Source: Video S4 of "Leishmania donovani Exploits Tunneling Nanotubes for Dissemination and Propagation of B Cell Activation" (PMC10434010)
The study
The authors expose primary mouse splenic B cells to L. donovani, a protozoan parasite that causes visceral leishmaniasis, and study how B cells interact with the parasite and with each other.

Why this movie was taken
It belongs to a comparison of parasite forms and species (amastigotes, promastigotes, Toxoplasma gondii tachyzoites). Here, purified naive splenic B cells are incubated with cultured L. donovani promastigotes (strain LV9) that were first opsonized with serum from Rag1-/- mice (which lack antibodies). A companion movie uses promastigotes without this serum. Single panel, greyscale transmitted light with a shadowed relief look (probably DIC); no fluorescent marker is visible. The round bodies are presumably the B cells; no parasite is labelled in the frames seen. No clock or scale bar is visible, and frame interval, duration and magnification are not stated.

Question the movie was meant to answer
How do B cells behave over time, individually and relative to one another, in the presence of serum-coated promastigotes?

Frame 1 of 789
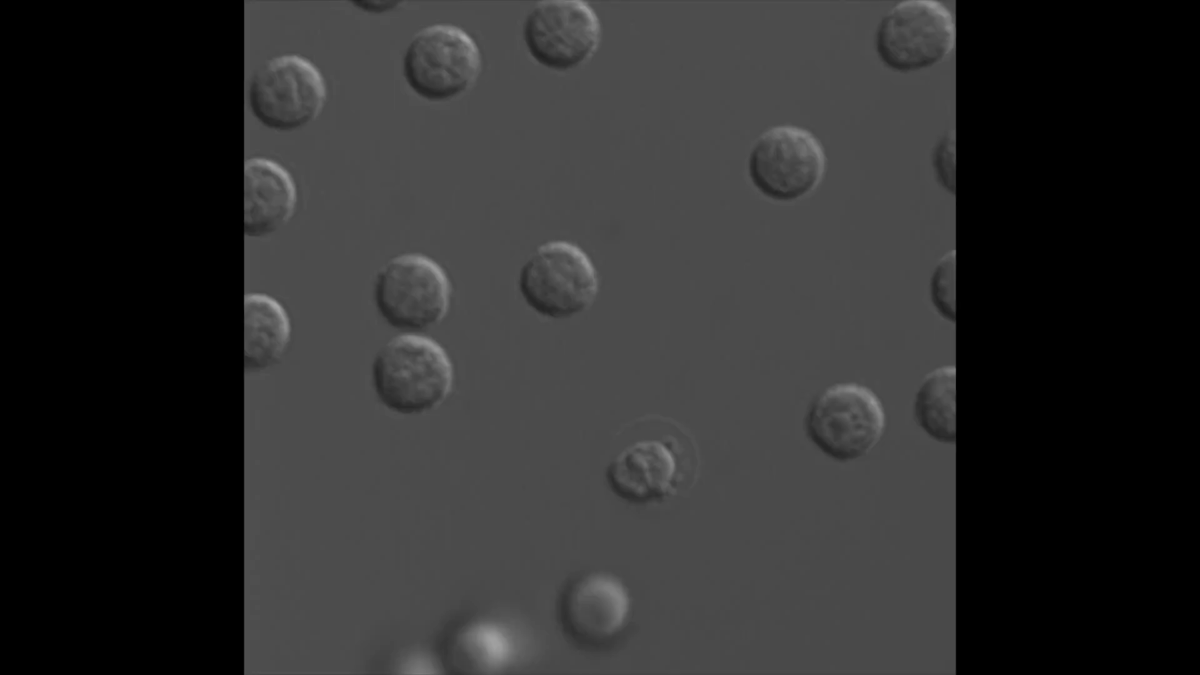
Naive splenic B cells are small resting lymphocytes, with a nucleus filling most of the cell and only a thin rim of cytoplasm. Each normally samples its surroundings through its B cell receptor and complement receptors such as CR2; in other systems, strong engagement of these receptors remodels cortical actin and activates the integrin LFA-1, helping B cells spread, crawl and stick to one another. Leishmania promastigotes are slender, flagellated cells. Rag1-/- serum has no antibody but should still supply complement, so it may coat them with C3 fragments that B cells can bind; in human serum, however, natural IgM starts this C3 deposition [PMC2903471], so the coat here could be sparse. The experiment asks whether meeting such parasites changes how B cells behave, alone and together.

At the start, the B cells look quiescent: nearly all are round, similar in size and well separated, with no obvious leading edge or trailing uropod. Two sit close together or just touching, which random settling could explain as easily as adhesion. A few cells lie outside the focal plane and may still be settling. One shrunken, lobed cell inside a thin, ballooned membrane is probably dying or dead, a useful reference for passive behaviour. No promastigote is recognizable, so parasite contact cannot yet be judged.

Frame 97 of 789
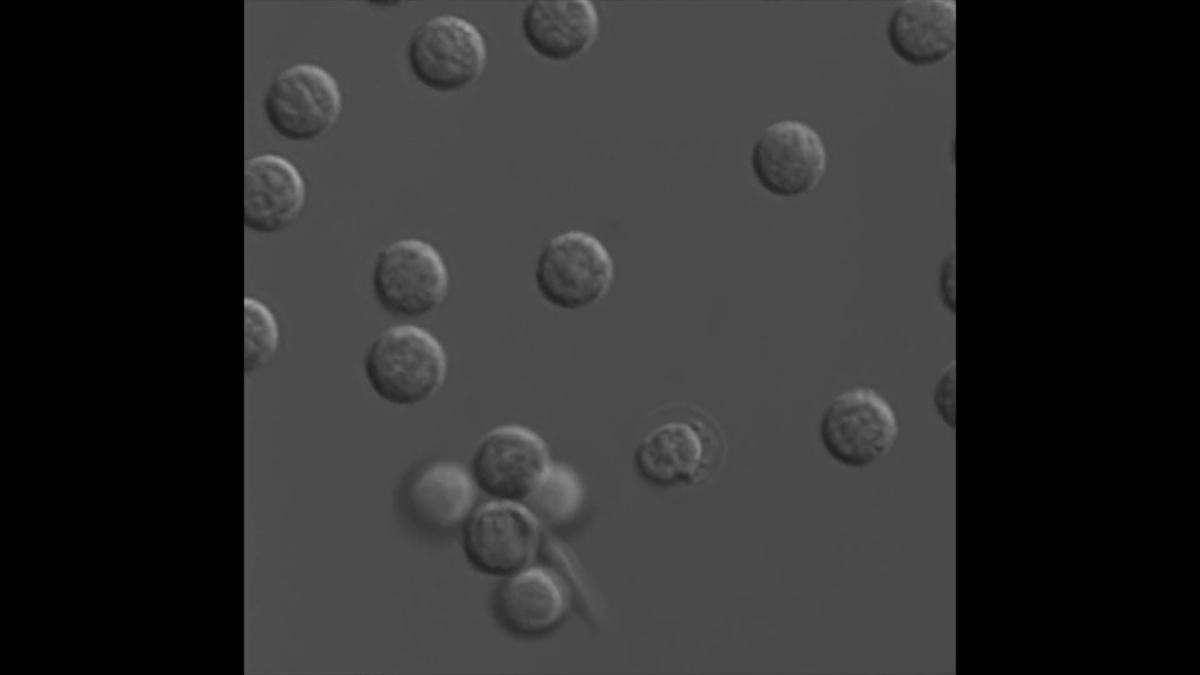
A live promastigote is probably holding several B cells together and towing them. The blurred cells at the edge, which I suggested were settling, now look like part of this cluster: at least five round B cells that turn and shift together, rise through the focal plane, then move quickly into the field. A slender, tapering body lies against two of them, with the shape expected of a promastigote.

The clustered B cells show no leading edge or uropod, so crawling is an unlikely motor; a beating flagellum would explain the tumbling and bursts of speed. Bulk flow fits poorly, because isolated B cells and the dying cell drift only slightly. Complement fragments on the parasite, bound by CR2, could provide the grip, though B cell receptor or direct B cell–B cell adhesion is also possible.

Cells away from the parasite stay round and single, and the close pair has separated slightly, favouring chance proximity over adhesion.

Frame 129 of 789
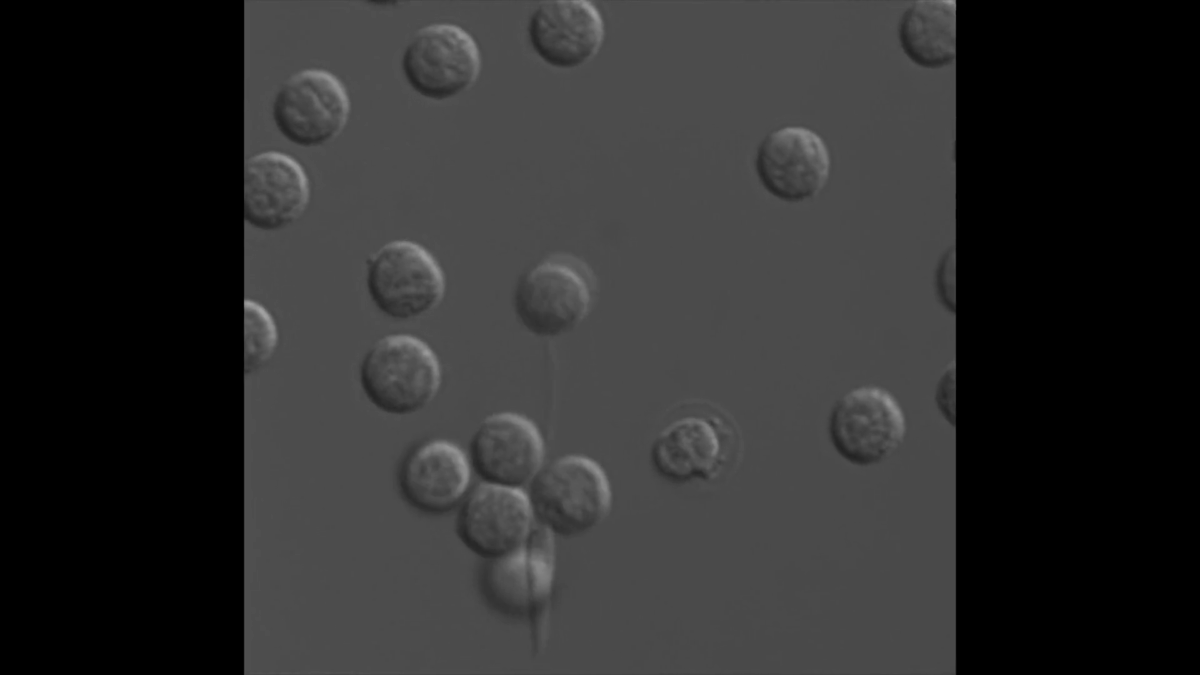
The promastigote now appears to be catching another B cell with its flagellum. A thin filament, visible only late in this interval, runs from the cluster to a B cell that had been sitting alone. That cell leaves the focal plane and then shifts toward the cluster, with a doubled edge suggesting fast movement, while its neighbours barely move. The tapered parasite body has swung into line with the filament, which fits a flagellum at its front end; a B cell tether is possible but less likely.

Earlier, the outlying cell of the cluster jerked about, with a hint of a filament beside it, so the flagellum may have been pulling that cell before it came to rest against the others. A beating flagellum thus probably gathers B cells that are not crawling themselves. Attachment could again involve complement and CR2, but the movie cannot identify the receptor.

Of the separated pair, one B cell is now slightly less round with a small knob, either early polarization or simply rotation.

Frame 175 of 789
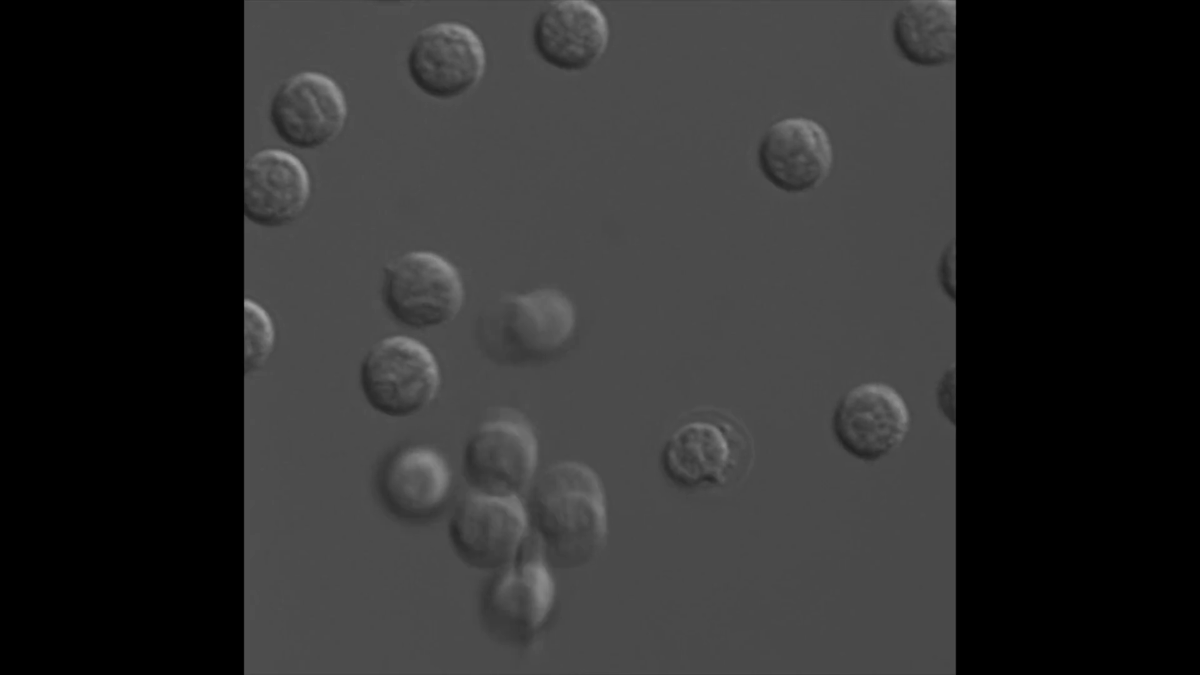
The promastigote keeps shaking the B cells it holds, without steadily drawing them in. The B cell at the tip of the presumed flagellum swings sideways, plunges toward the cluster, then swings back out, staying round throughout. That to-and-fro path fits a beating flagellum better than a contracting B cell tether or crawling. "Gathers" in my earlier note was therefore too strong: so far this cell is captured but not brought in.

The motion now spreads through the cluster. Its uppermost B cell is lifted out of focus and displaced, then returns against its neighbour, and finally several clustered cells show doubled edges while free cells stay sharp. Attachment therefore seems flexible but strong enough to survive pulling, whether to the parasite or between B cells. The outlying B cell does not share the final jolt and sits slightly farther off, so it is probably loosely held or free.

The B cell with the knob shifts toward the captured cell, keeping the knob in place; stirred fluid or early motility could explain this, and the dying cell drifts too.

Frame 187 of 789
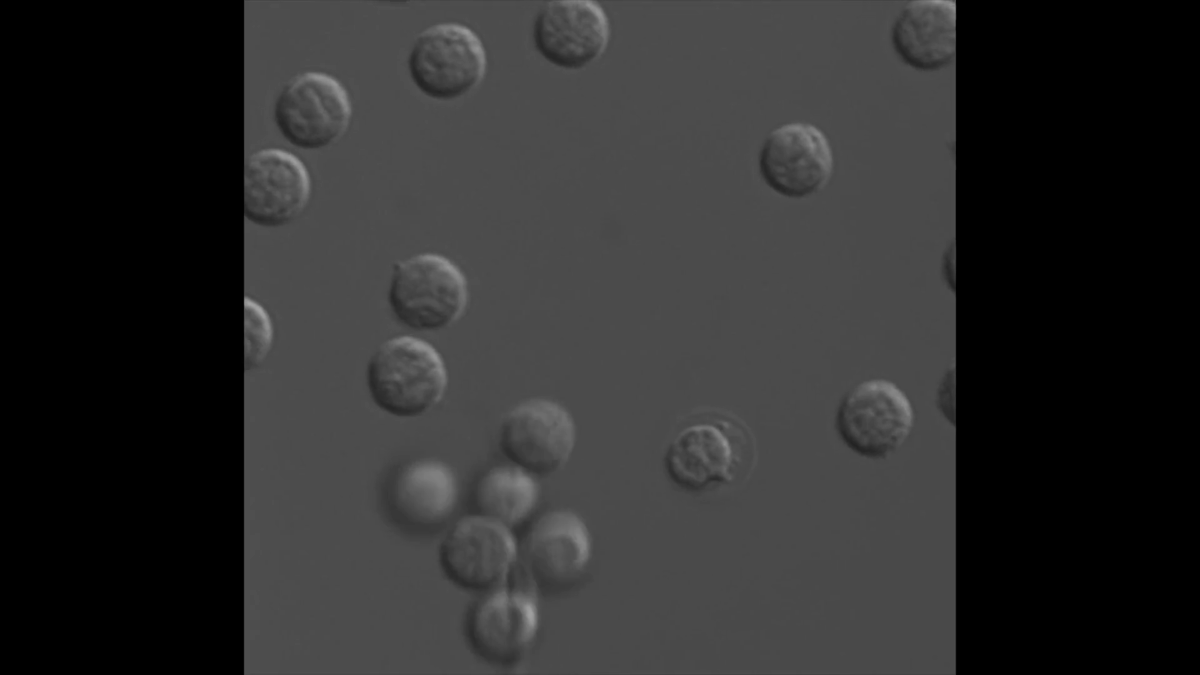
The promastigote has probably now brought its captured B cell up to the cluster, so my "captured but not brought in" holds only up to the previous note. The cell drops far out of focus as it approaches, pauses there, then swings quickly in and comes back toward focus beside the uppermost clustered cell. It stays round with no leading edge, so an outside pull remains more likely than crawling. A bending flagellum could do this, though the filament itself is not visible here.

As the captured cell arrives, the uppermost B cell is displaced and tilts out of focus, and the cell beside the parasite body is jolted too, suggesting that force passes through the group. The two cells appear to touch, but they differ in depth, so adhesion between them is unproven. It would need to survive the next swing.

The parasite body stays wedged among the lower B cells, while the outlying cell drifts only slightly, much like the free pair, consistent with weak or no attachment.

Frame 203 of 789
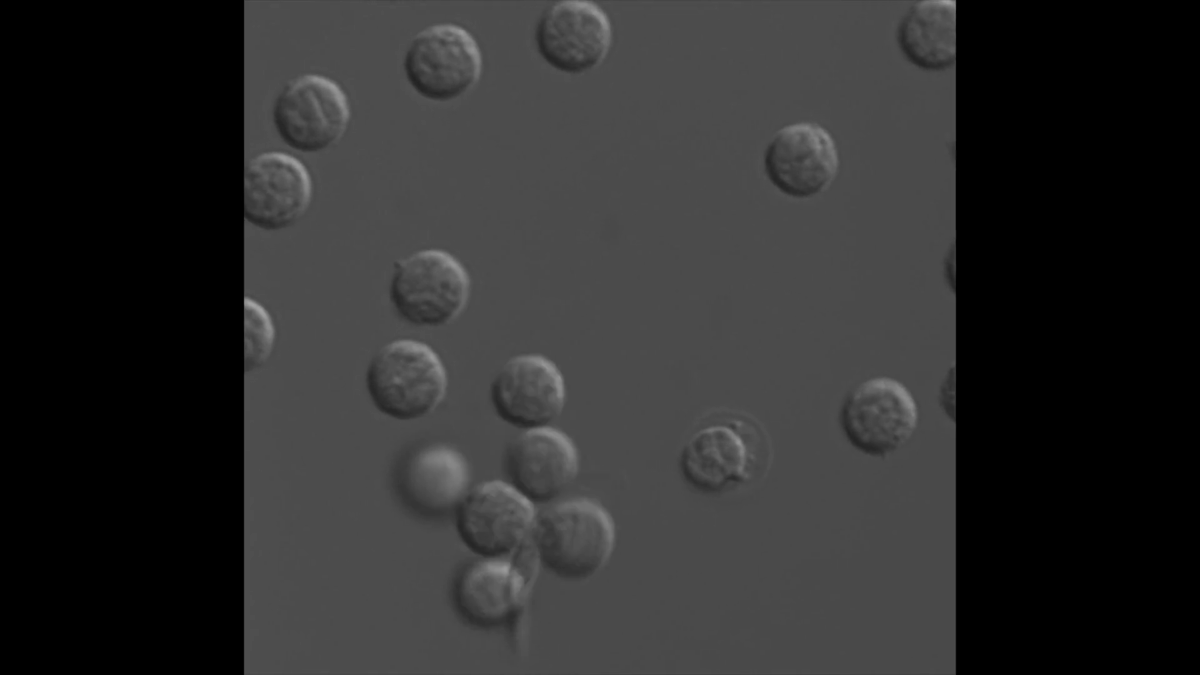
The parasite-bound cluster now behaves as one flexible chain, so the captured B cell is probably firmly attached. After a brief pause, the B cell beneath it rises from well out of focus and swings sideways quickly; the captured cell shifts outward yet remains against it. This is the test I was waiting for, and surviving it favours adhesion over chance overlap. Whether the two B cells bind each other or share a flagellum between them remains unclear.

The promastigote body is clearer, wedged where three B cells meet, and probably acts as the hub. A thin extension projects beyond the lowest cell; it could be the flagellum or the drawn-out rear end, so my assignment of the flagellum to the opposite end is less certain.

The outlying cell shifts with the cluster during the fast swing, more than most free cells, so weak attachment or local stirring is possible. All cluster members stay round, still suggesting passive transport rather than crawling.

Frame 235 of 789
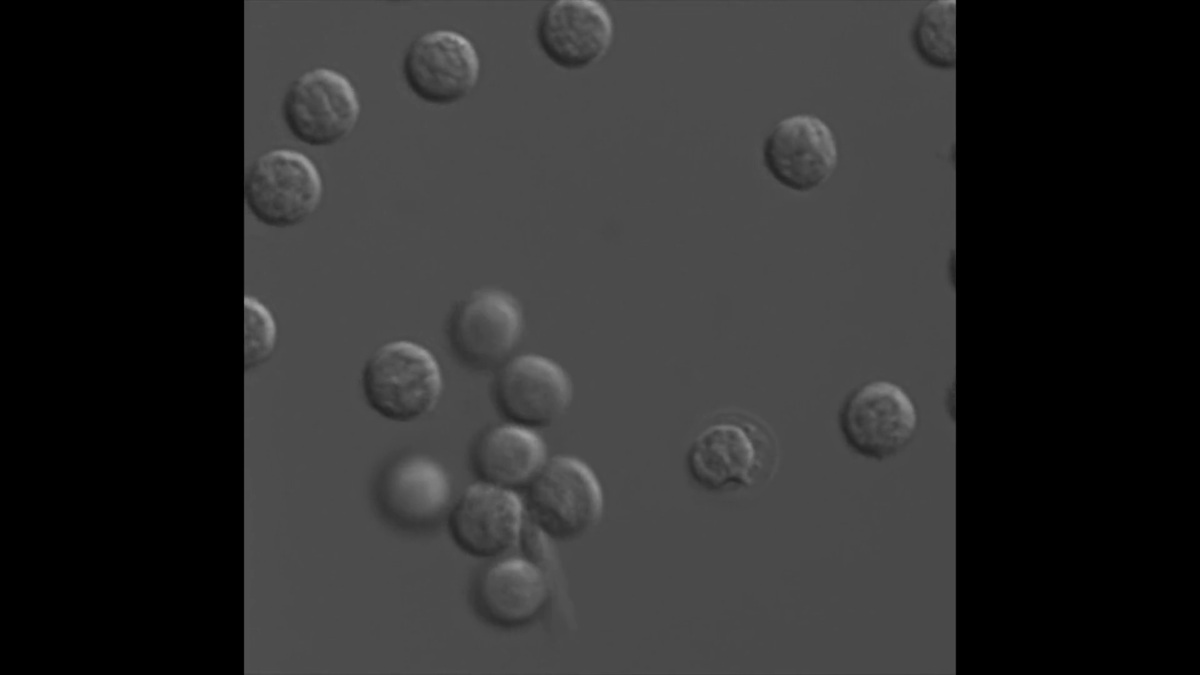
The promastigote is probably recruiting another B cell to the end of its chain. The B cell with the knob abruptly shifts toward the captured cell, then tips far out of focus and ends beside it. It stays round and loses the visible knob, so rotation under an outside pull fits better than crawling. Its former partner hardly moves, which argues against bulk flow. This repeats the first capture: a faint strand, possibly the flagellum, shows briefly between the captured cell and the newcomer soon after the shift, although the strength of the new attachment is untested.

The chain's links look extensible. The B cell below the captured one swings away from the hub and returns, leaving a clear gap beneath the captured cell that then closes. Firm attachment was therefore too strong a reading; a flagellum or thin tether between them fits better than broad adhesion. Fine strands near the parasite's chain-facing end favour the flagellum lying there, making the opposite extension probably its rear.

The B cells around the parasite body then pack closer, while the outlying cell drifts away, suggesting it is free.

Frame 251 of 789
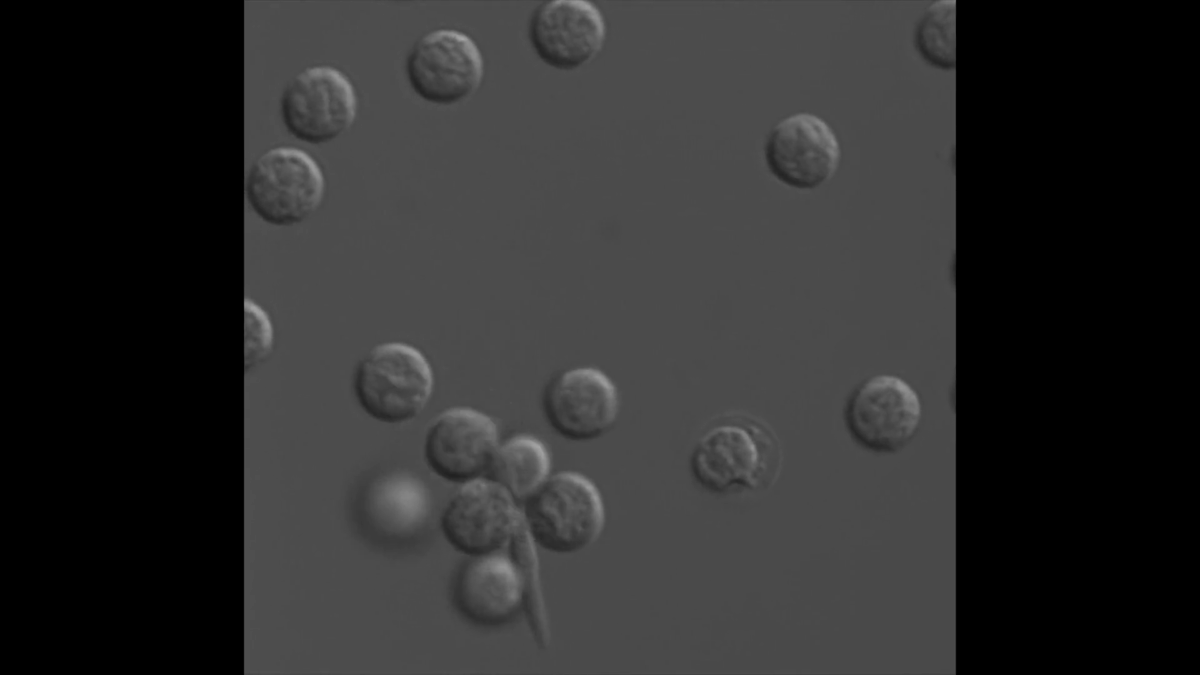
The promastigote probably pulls its newest B cell into the cluster while the previously captured one comes loose. Both cells first blur together; the newcomer drops toward the hub as the other is pushed outward and settles into focus. After a pause, the newcomer swings in again, ending against the small B cell above the parasite. The displaced cell barely moves during this second pull and leaves a clear gap, so it is probably no longer mechanically linked. Capture therefore looks reversible, and my chain of linked B cells has at least one weak link. The two blurred cells could be confused as they pass, though their paths favour this reading.

The parasite body is now sharper: its tapered end projects freely past the lowest cell, while the other end points into the B cell group. This strengthens the view that B cells collect around the flagellar end, probably through flagellar pulling and adhesion. They remain round, with no sign of crawling.

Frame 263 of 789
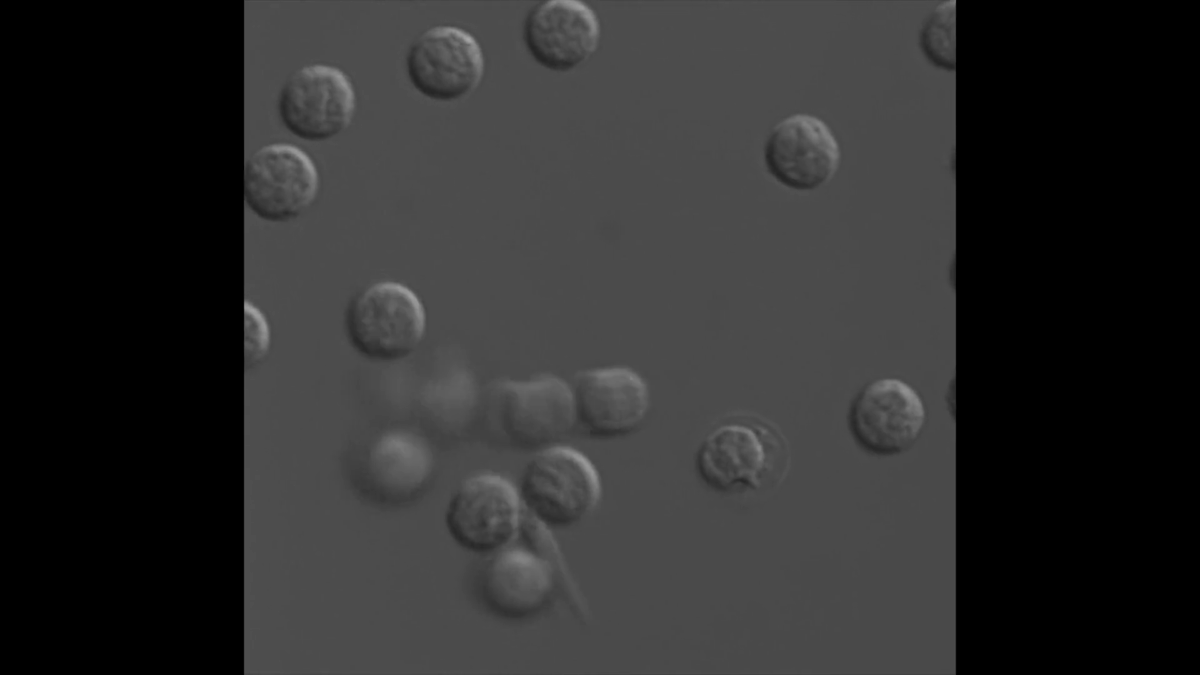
The promastigote probably sweeps its outer B cells through a wide arc while its body stays anchored among three others. The newcomer and the small B cell first jerk out of focus, and the small one briefly returns to the hub. The newcomer then swings far to one side, whereas the small cell only lifts off the hub. On the return stroke one cell, probably the small one, reaches the opposite neighbour, which shifts outward, while the other trails behind as a deep blur. The hub cells and parasite body only tilt and shift slightly, which argues against bulk flow and places the moving part beyond the parasite's B cell-facing end. In other work, *Leishmania* flagella can switch to asymmetric, ciliary-like beats that rotate the parasite [PMC7595685], and one such stroke could explain this arc. The filament itself is unresolved, and blur makes the swinging cells' identities tentative.

"Pulled into the cluster" was too final for the newcomer: a gap now separates the outer cells from the hub, fitting a flexible link better than tight B cell adhesion. During the swing, a neighbouring B cell jumps almost a cell diameter and stays there, probably pushed or released. The outlying cell also jolts, so stirring or contact contributes.

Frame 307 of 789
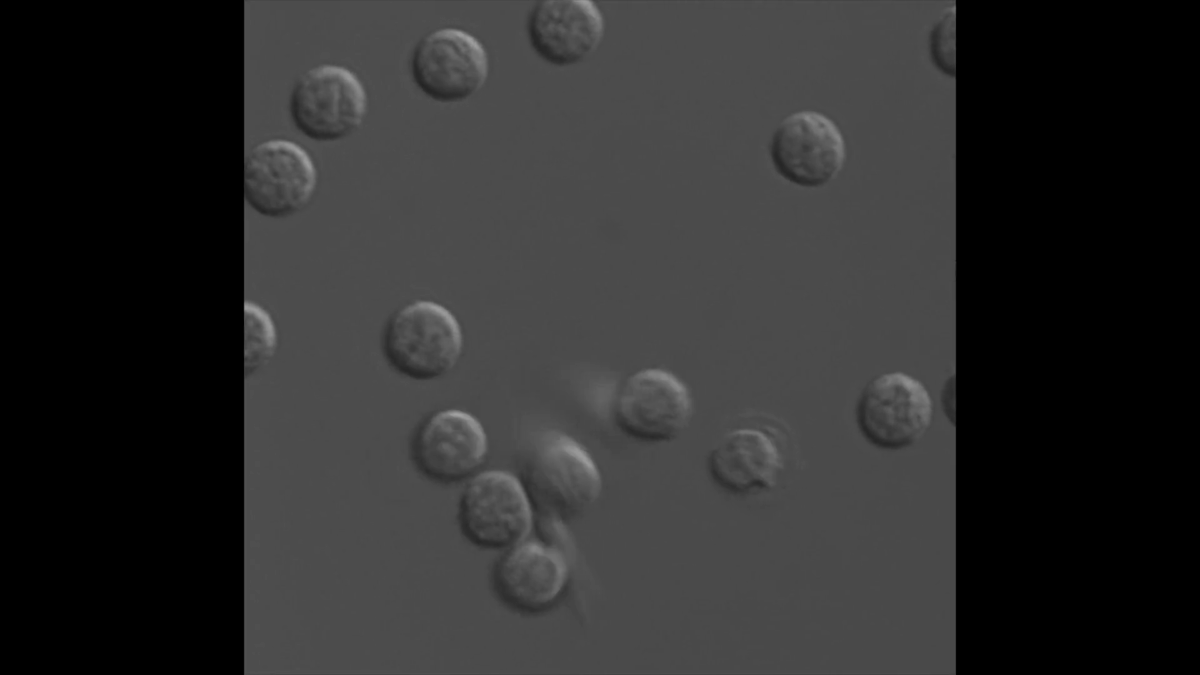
The promastigote probably keeps swinging its two outer B cells through repeated strokes, each briefly packing the cluster before pulling it apart. Early on the hub itself is shaken: the parasite's tapered rear swings sideways and back, and the B cells flanking it are jolted, yet none lets go. The newcomer and the small B cell meanwhile tip deep out of focus in a line leading from the hub, then return and come to rest against the hub cells. That compact arrangement holds briefly before both leave focus again, ending as faint blurs, one behind a hub cell. Contact alone therefore does not lock these B cells together; a flexible flagellar link still fits best, though no filament is resolved.

The front of the parasite stays wedged between the hub B cells through every stroke, so grip there looks stronger. In the last, fastest stroke the hub cell nearest the swinging pair is jolted too.

The outlying B cell abruptly shifts inward and now lies almost touching the hub, so calling it free was premature; a weak tether or stirred fluid could explain the jump. A free B cell nearby also drifts inward slowly, still round, which favours stirring over crawling.

